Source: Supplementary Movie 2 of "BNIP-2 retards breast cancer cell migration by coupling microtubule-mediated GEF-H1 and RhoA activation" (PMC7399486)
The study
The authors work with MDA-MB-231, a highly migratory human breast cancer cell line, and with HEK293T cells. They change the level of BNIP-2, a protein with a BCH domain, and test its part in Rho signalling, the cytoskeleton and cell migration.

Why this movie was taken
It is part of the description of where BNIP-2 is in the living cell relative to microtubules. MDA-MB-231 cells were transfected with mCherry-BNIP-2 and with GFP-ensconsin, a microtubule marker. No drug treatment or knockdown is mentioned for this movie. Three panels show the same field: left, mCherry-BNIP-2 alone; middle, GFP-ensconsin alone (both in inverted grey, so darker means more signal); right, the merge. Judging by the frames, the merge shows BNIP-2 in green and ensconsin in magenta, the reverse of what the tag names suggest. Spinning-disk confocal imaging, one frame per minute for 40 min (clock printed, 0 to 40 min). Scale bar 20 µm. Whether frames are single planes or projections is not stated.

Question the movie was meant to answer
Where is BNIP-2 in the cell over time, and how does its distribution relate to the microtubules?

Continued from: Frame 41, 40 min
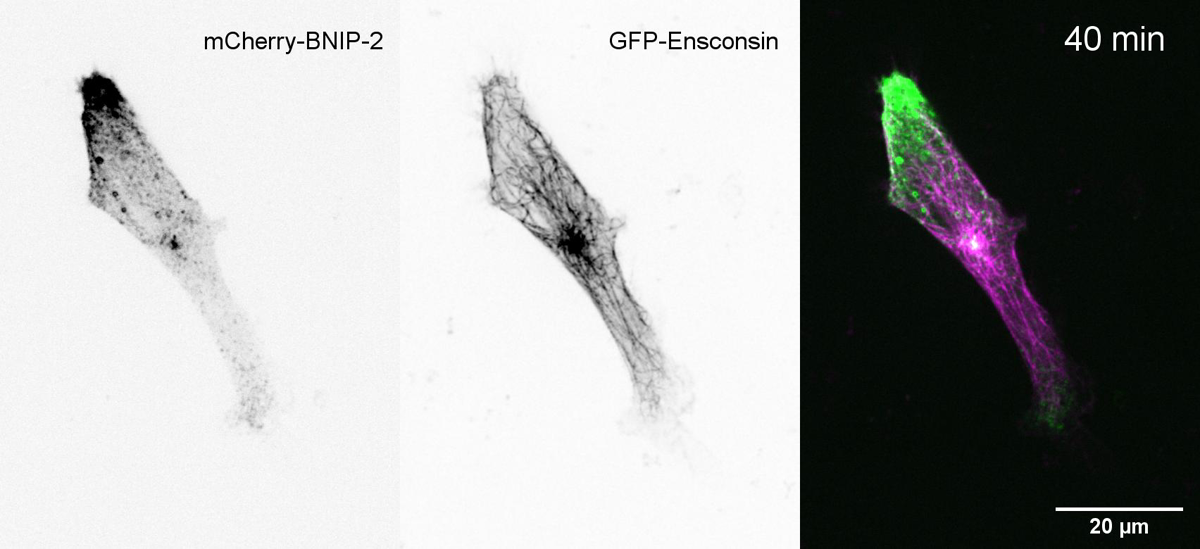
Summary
This MDA-MB-231 cell keeps an elongated microtubule scaffold, marked by ensconsin, while BNIP-2 moves through it as puncta and ring-shaped structures, probably including vesicles. BNIP-2 is concentrated in one end and a side arm from 0 min, with a smaller cluster on the knot where microtubules converge. To about 24 min the opposite, BNIP-2-poor end retracts some 27 µm over the substrate, fastest between 3 and 8 min, its microtubules bow and loop, probably under compression, and the BNIP-2-rich end creeps forward about 2.5 µm. The arm is absorbed into a corner by 18–23 min. The knot loosens around 10–12 min, regains a radial focus from 19–20 min and is a clear aster by 33 min, probably the centrosome throughout. From about 24 min the former tail respreads, gaining about 10 µm by 33 min. From 34 min the BNIP-2-rich end withdraws about 10 µm in five minutes and the aster turns toward the former tail, so polarity reverses. BNIP-2's edge pool shrinks and breaks up by 38 min, then condenses into a cap at 40 min. The cell shortens from about 85 to 62 µm, relengthens to 71 µm and ends near 64 µm. Contraction, transport and Rho activity were not measured, so their roles remain inferred.

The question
BNIP-2 stays enriched at one cell end throughout, with smaller pools in the arm, at the tail tip (16–23 min and from 29 min) and on the microtubule focus (0–8 min, weaker to 18 min, compact again from 19–20 min). It does not coat the microtubule array: the densest ensconsin bundles, especially behind the focus, are mostly BNIP-2-poor, while its main pool lies where ensconsin is faint until the last minutes. Some BNIP-2 follows filaments between the edge pool and the focus, best seen at 25–28 min, around 36 min and along the margins at 40 min. The channels are displaced by 2–5 µm for the first 12 min; with outlines matched, a weaker form of the same overlap is present from the start. The movie answers the question partly. Distribution is clear and partial overlap is supported, but binding, transport and direction are unresolved at one frame per minute.

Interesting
First, the BNIP-2-rich end is the slow front while the tail retracts, yet it later withdraws about 10 µm and finishes with a compact cap. BNIP-2 could promote local Rho-driven contraction, or simply concentrate as membrane folds and the end thickens. The reversal is clear, its cause uncertain. A Rho biosensor with a volume marker, plus local BNIP-2 recruitment, would test this.

Second, BNIP-2 gathers on the microtubule focus from 0 min, scatters while the focus is distorted (about 9–18 min) and regathers as the aster re-forms. It may sit on recycling or Golgi vesicles held by dynein. I am fairly confident of the location, less of the identity. Pericentrin, Rab11 and Golgi markers, with dynein inhibition, would test it.

Third, BNIP-2 forms ring-shaped structures (2, 8, 40 min), suggesting vesicle membranes, possibly endosomes or macropinosomes. The rings are fairly convincing, but overexpression could create them. Endogenous tagging, endosomal markers, dextran uptake and subsecond imaging would establish their identity and whether they travel along microtubules.

